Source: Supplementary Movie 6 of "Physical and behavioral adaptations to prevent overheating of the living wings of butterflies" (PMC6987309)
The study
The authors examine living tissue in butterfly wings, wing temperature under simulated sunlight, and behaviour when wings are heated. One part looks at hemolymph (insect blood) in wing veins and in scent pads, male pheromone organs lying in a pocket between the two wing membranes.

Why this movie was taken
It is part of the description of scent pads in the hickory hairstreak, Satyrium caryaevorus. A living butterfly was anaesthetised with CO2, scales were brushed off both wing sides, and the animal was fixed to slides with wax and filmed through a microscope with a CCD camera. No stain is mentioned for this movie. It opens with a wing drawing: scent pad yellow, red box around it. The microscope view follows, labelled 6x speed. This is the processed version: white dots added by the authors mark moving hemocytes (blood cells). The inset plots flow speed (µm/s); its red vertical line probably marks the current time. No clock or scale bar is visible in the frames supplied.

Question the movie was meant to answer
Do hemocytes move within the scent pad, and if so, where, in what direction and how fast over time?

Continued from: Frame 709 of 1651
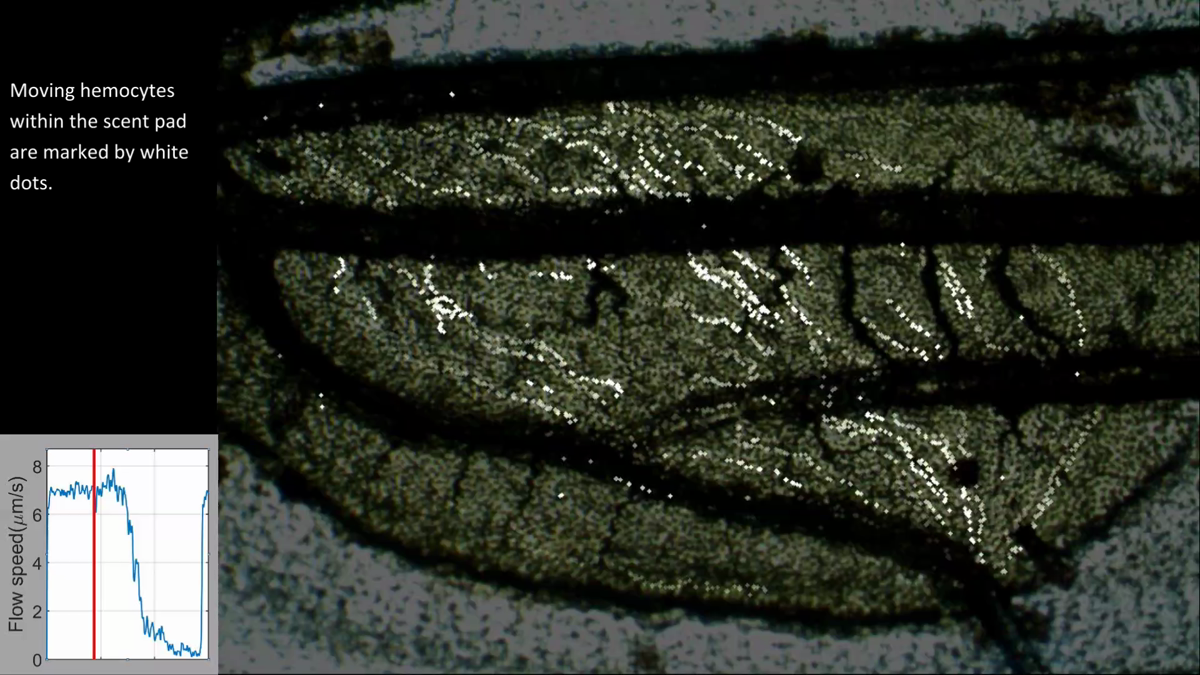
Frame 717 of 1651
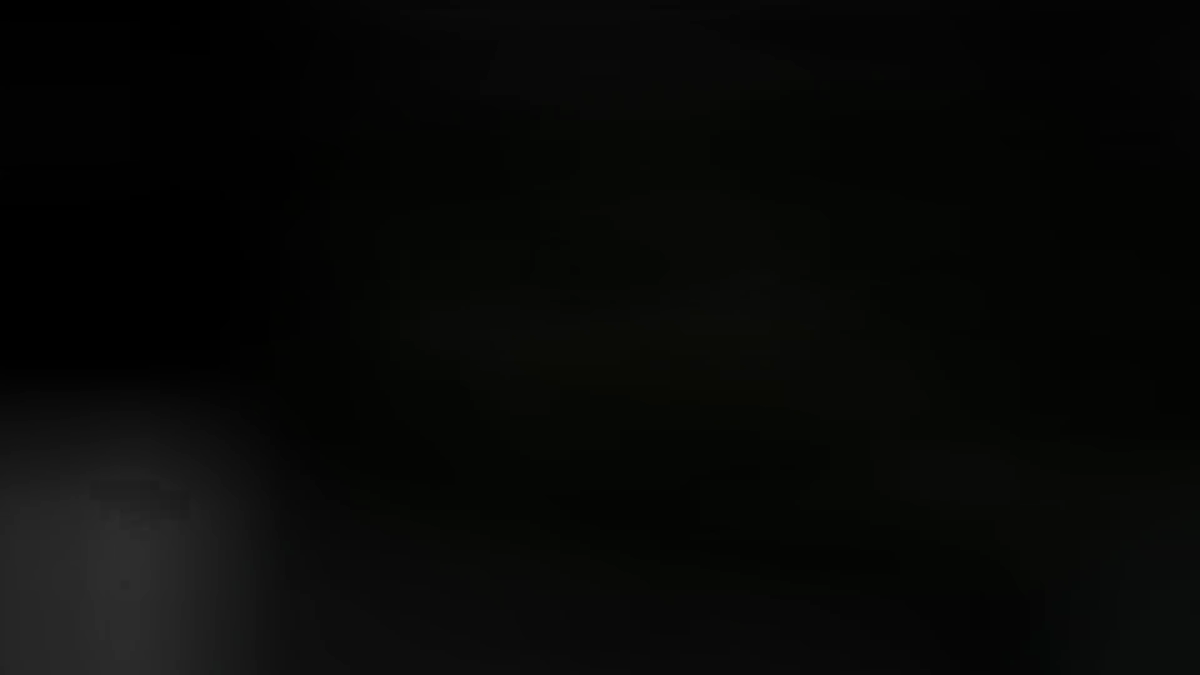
The scent pad's flow cannot be followed here, because the whole view blurs and fades to black, speed plot included. The hemocyte tracks are lost to a scene change, not to an arrest of hemolymph. In the last clear view, hemocytes still had fresh tracks through the middle and forked sectors, and the time marker stood in the steady phase near 7 µm/s, well before the plotted fall.

What remains untested is the cause of that fall. If the pump weakens, whether it pushes hemolymph from the thorax or draws it out at the pad's outlet, hemocytes should slow in all sectors together while keeping their routes; if a vein or tissue channel clogs, one sector should stall first, perhaps with cells diverted around it. The near-complete recovery at the end of the trace makes a lost pumping drive the likelier guess. If live footage returns, the time marker will show whether part of the record was skipped.

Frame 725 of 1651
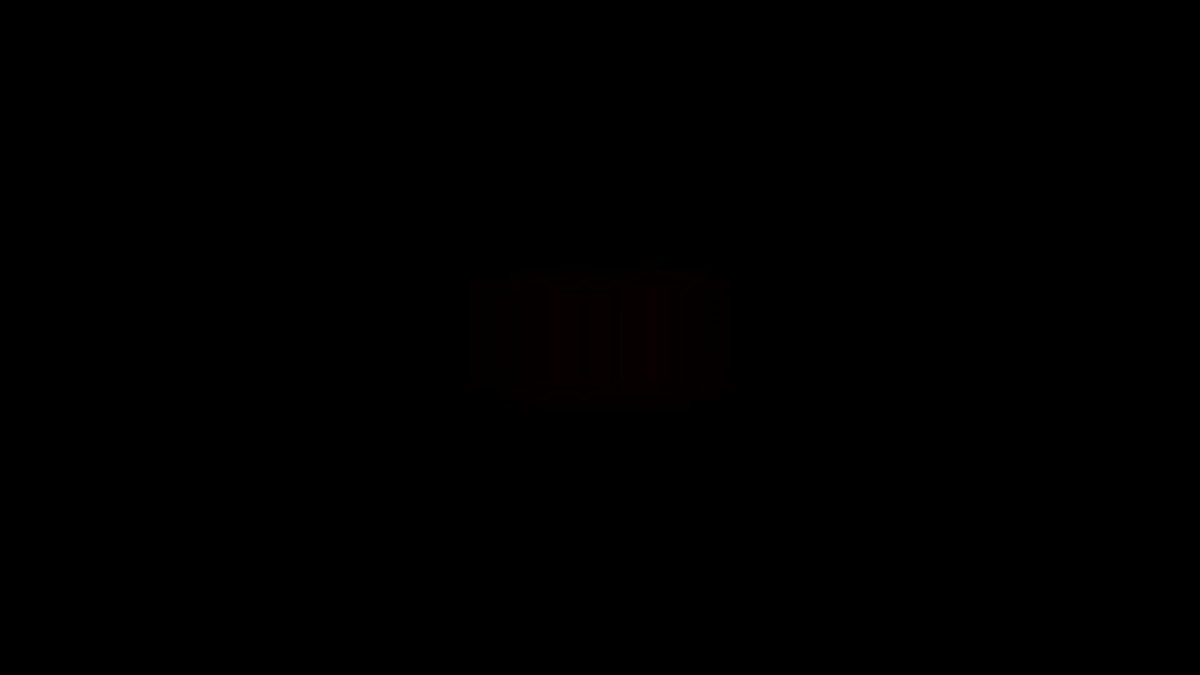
The scent pad is out of view, so nothing can be said about its hemocytes here: the scene has gone fully black, and only a faint, blurred patch is beginning to appear at the centre. That patch is probably a caption fading in rather than tissue, since it has none of the veins, granular sectors or tracks of the pad.

The last living view therefore still stands as the evidence, with hemolymph seeping through the middle and forked sectors at about 7 µm/s. A caption at this point may introduce a different stretch of the recording, perhaps the plotted fall in speed, but that is a guess. If the flow looks different when the pad returns, the change may have developed during time that was not shown, so its onset could not be judged from this break.

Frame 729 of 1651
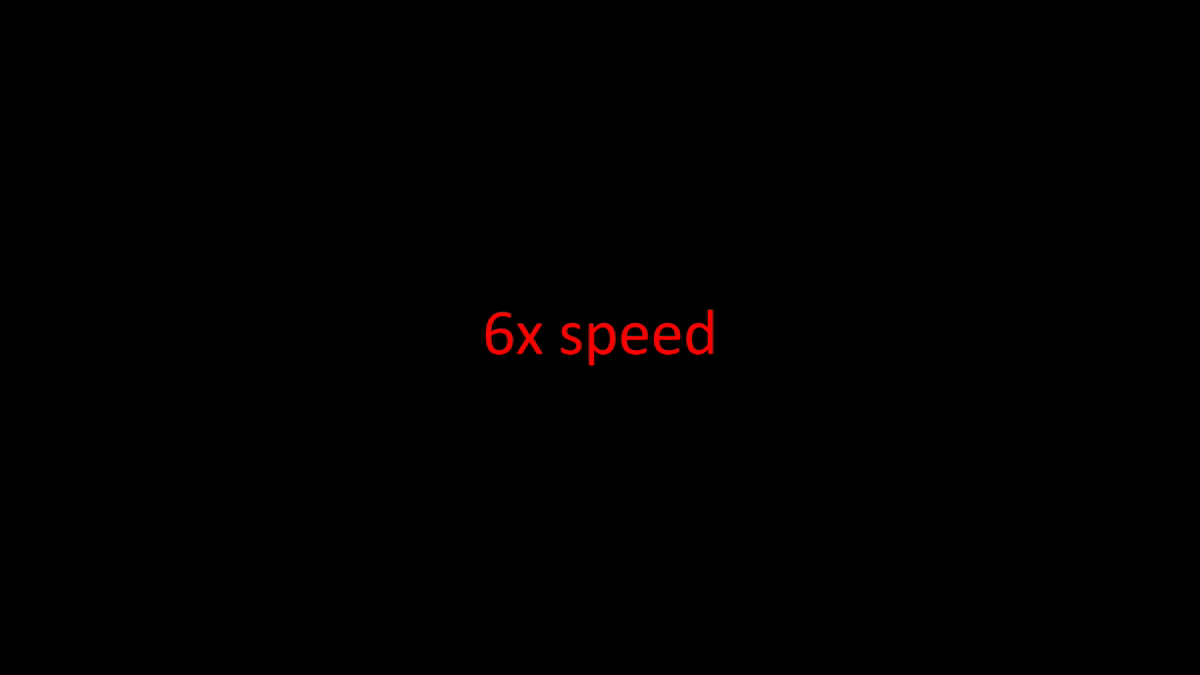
The scent pad is still out of view, so its flow is untested over this interval; the caption has sharpened to "6x speed", confirming that the patch was text.

When the pad returns, hemocytes will seem to rush. At an unchanged 7 µm/s they would cross the tissue as if moving at about 42 µm/s, so faster-looking cells alone would not mean stronger pumping, and the plotted speed is the safer guide. Faster playback should also bring out slow changes. In other butterflies and moths, the heart periodically reverses its beat, and wing hemolymph can shift in and out over minutes.

If the earlier live stretch ran near real time, which is a guess because it showed no speed label, it covered too little time to count strongly against tidal flow, so I leaned on it too heavily. A fall in speed followed by reversed tracks would favour tidal exchange; a fall and recovery along the same routes would favour an intermittent, one-way drive.

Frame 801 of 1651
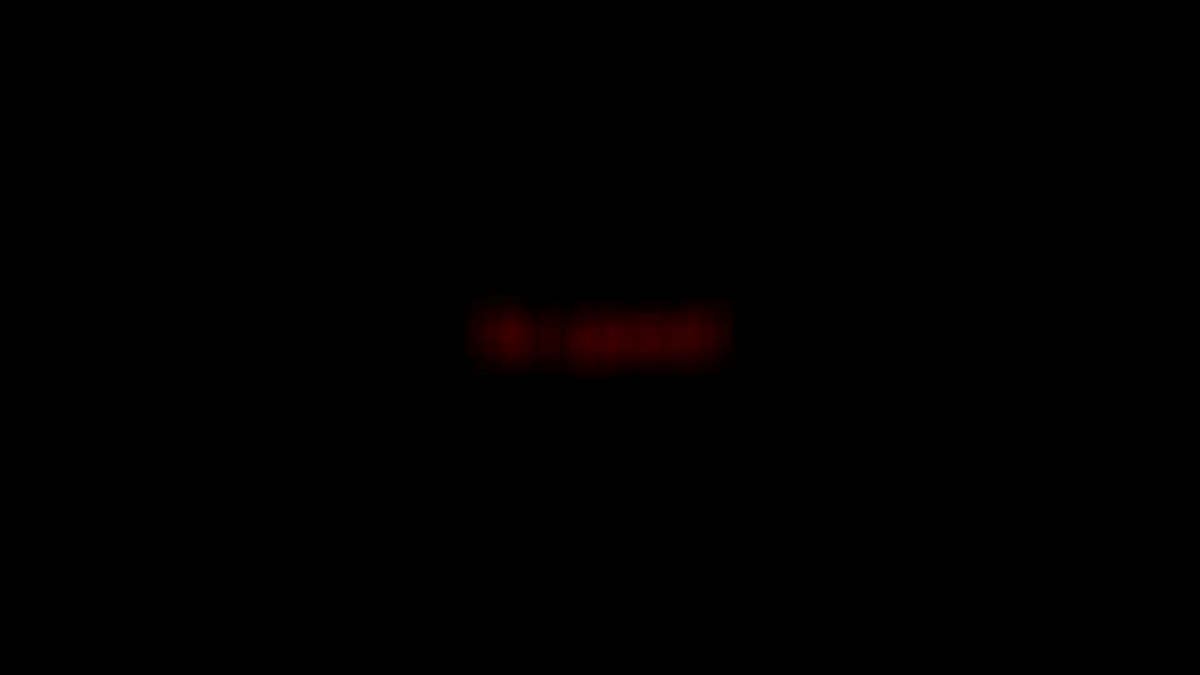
The scent pad is still out of view, and only the caption fades over this interval, so the tissue's flow is neither shown to continue nor shown to stop. The last evidence remains one-way seepage of hemocytes through the middle and forked sectors at about 7 µm/s.

When the pad returns, the routes will say as much as the speed. If hemocytes again enter beside the leading-edge veins and gather at the outlet of the forked sector, the channels between the pad's cells are probably a lasting part of its structure, and any change in speed would more likely come from the pumping behind them. If the routes have shifted, local resistance in the tissue or a reversed pressure difference becomes more likely.

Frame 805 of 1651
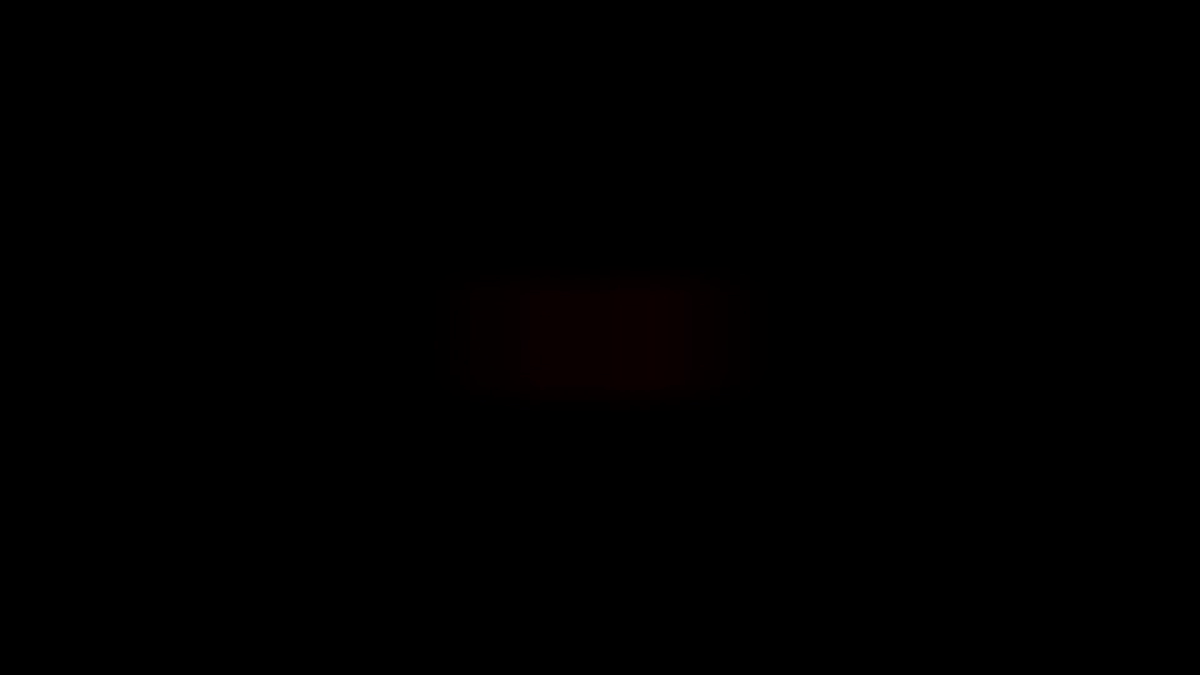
The scent pad is still out of view: only the last of the caption fades to near-black, so this interval says nothing about whether its hemocytes keep moving, slow or reverse. The last living evidence is still one-way seepage at about 7 µm/s.

If that slow speed holds when the pad returns, it need not mean poor supply. At 7 µm/s, hemolymph would take roughly 15 seconds to pass 100 µm of tissue, while small molecules typically diffuse across the few micrometres to a neighbouring cell in well under a second. Secretory cells beside these channels could therefore probably exchange water and small precursors with the passing fluid. By the same reasoning, a brief stall would probably matter little to them, whereas a long one could let the local supply run down. The length of the plotted fall is thus worth judging, along with its depth.

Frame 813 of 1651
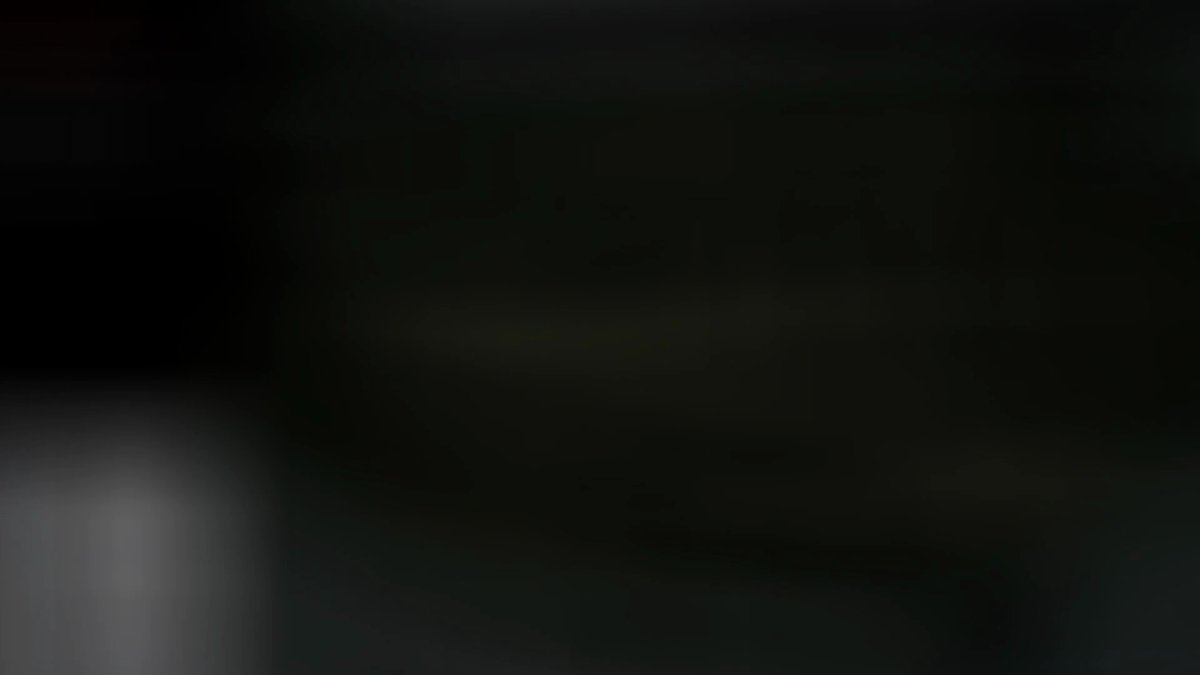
The wing appears to be coming back into view, but its hemolymph flow still cannot be read: after full black, only faint, blurred bands emerge, in roughly the layout of the scent pad and its veins, with no hemocyte or track resolved. The much brighter patch beside them is probably the speed plot fading in, so it should not be taken as bare wing membrane or a tissue response.

Once cells can be followed, a fall in plotted speed will have one more possible cause besides lost pumping or a blocked channel: hemocytes can stick to tissue. Sticking should stop cells one by one while neighbours keep moving past them, whereas a lost driving pressure should slow cells across all sectors at nearly the same time. The movement of individual cells will therefore be needed to interpret the averaged trace.

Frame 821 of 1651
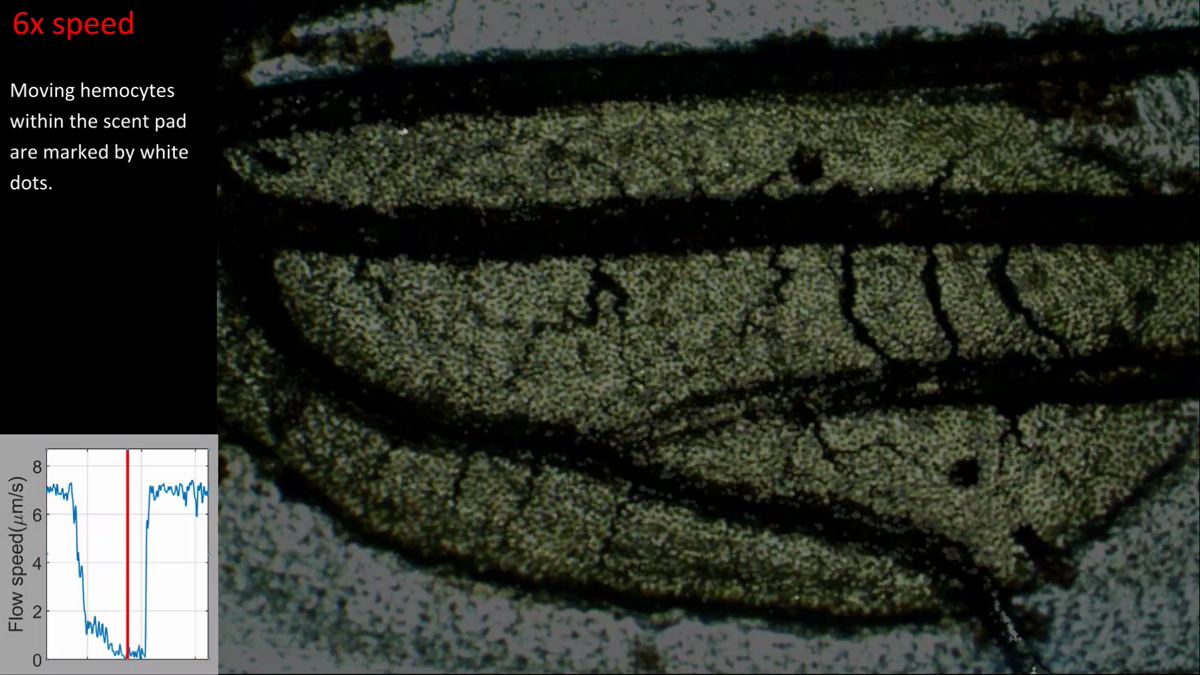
The scent pad's perfusion has almost stopped. The living view returns with the time marker in the trough of the trace, at roughly 0–0.3 µm/s, and almost no marked hemocytes between the veins. The near-absence of dots alone would be weak evidence, since tracking may only be starting, but it agrees with the plot. The stall developed off-screen: the marker has skipped the whole fall, so I cannot tell whether cells slowed together or sector by sector.

All sectors look empty of tracks, which favours a lost driving pressure over one clogged channel. The trace falls steeply, then tails off slowly, as might happen if pumping stopped and residual pressure drained through the narrow tissue spaces. Its later recovery is much sharper, suggesting a restart. A pause in pumping, perhaps at a heartbeat reversal or from CO2, is a guess. The veins, fine branches and pad outline look unchanged, so the pad has not visibly collapsed.

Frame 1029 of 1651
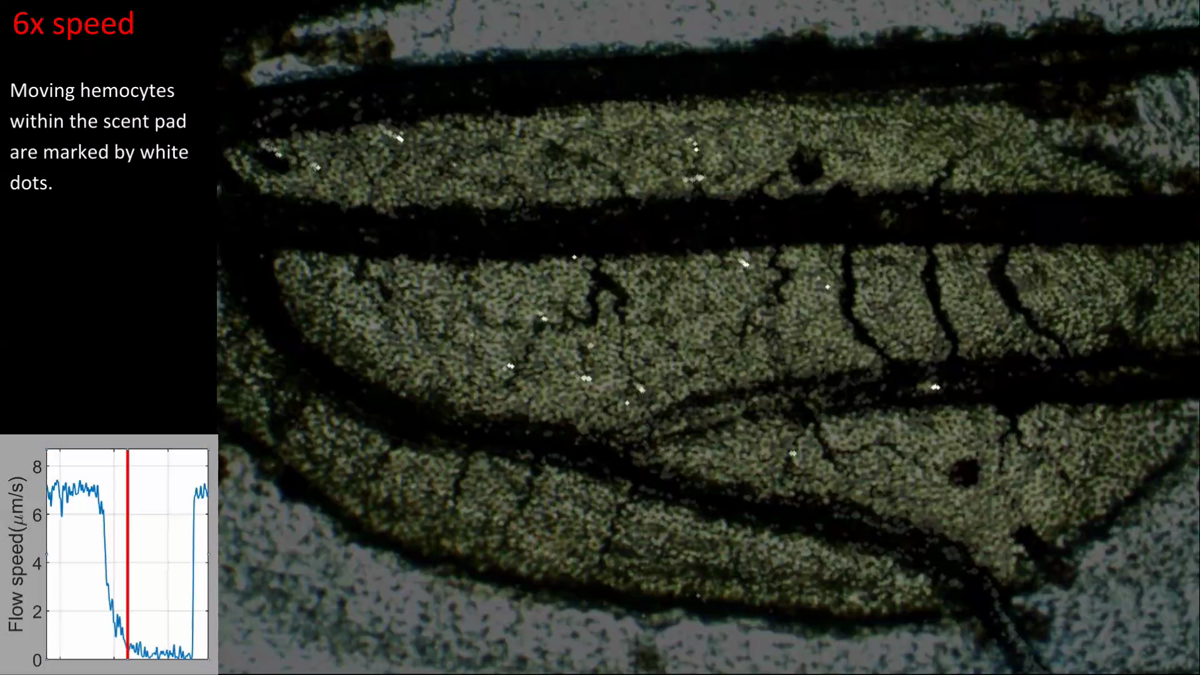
The scent pad's perfusion switches on and off: hemocytes surge back from the stall, hold a plateau near 7 µm/s, then slow again to about 0.5 µm/s. The restart takes roughly 9 frames, whereas the fall takes about 40, steep at first with a slower tail, repeating the earlier asymmetry. A pump that starts quickly, then stops and lets pressure even out through narrow spaces would explain this.

Hemocytes resume their old routes, so the channels survive a stall. During the fall, tracks become short, tightly spaced and few in all the main sectors within a few frames of each other. This favours a lost shared drive over a clog or individual sticking. No reversed phase is evident, which argues against tidal exchange.

The outlet is now visible in use: while the pad slows, a track in the forked sector continues to the leaving vein, and marks then advance down that vein away from the pad. Hemocytes therefore drain from the tissue by this vein.

Repeated recovery makes progressive failure under CO2 unlikely, though CO2 could alter the rhythm. The drive could be a push from the base or a pull at the outlet. In Parrhasius m-album, the authors' companion footage shows a "wing heart" beating at this corner of the pad and drawing hemolymph through it; a similar pump just beyond this view is a good guess, with periodic heartbeat reversal as another possible gate.

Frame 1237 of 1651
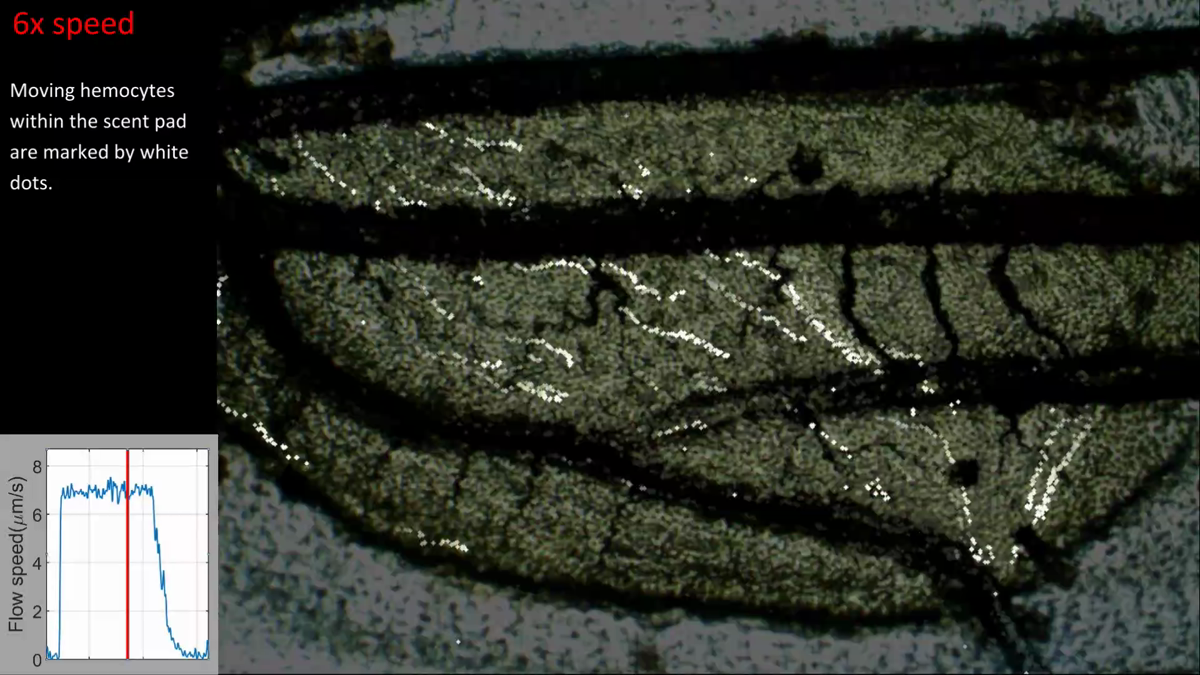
The scent pad's perfusion completes another off-on cycle. The last creeping hemocytes vanish and the stall holds near 0.2 µm/s. Flow then jumps to about 7 µm/s, and tracks appear in all the main sectors within a few frames, with some in the far-border strip. Such a shared restart fits a returning common drive, pushing or pulling, better than local unblocking.

Hemocytes again run obliquely through the middle sector and converge on the forked sector's outlet. None of the routes reverses. Just before the restart, while the pad itself is still near zero, a few marks appear in and beside the leaving vein. They could mean that flow there resumes first, as a downstream pump would predict, but they are too few to give a direction and may be tracking noise.

Tracks are densest soon after restart and then thin out, although speed stays level. The previous plateau showed no such steady thinning, so this probably reflects chance arrivals or the marking rather than cells flushed out after the stall. Cell traffic and flow speed are therefore not interchangeable.

On the plot, this plateau lasts about as long as the fall plus stall before it. Roughly equal halves suit an alternating rhythm, perhaps of the heart or of a wing heart, but no pump is in view. The trace shows another fall ahead.

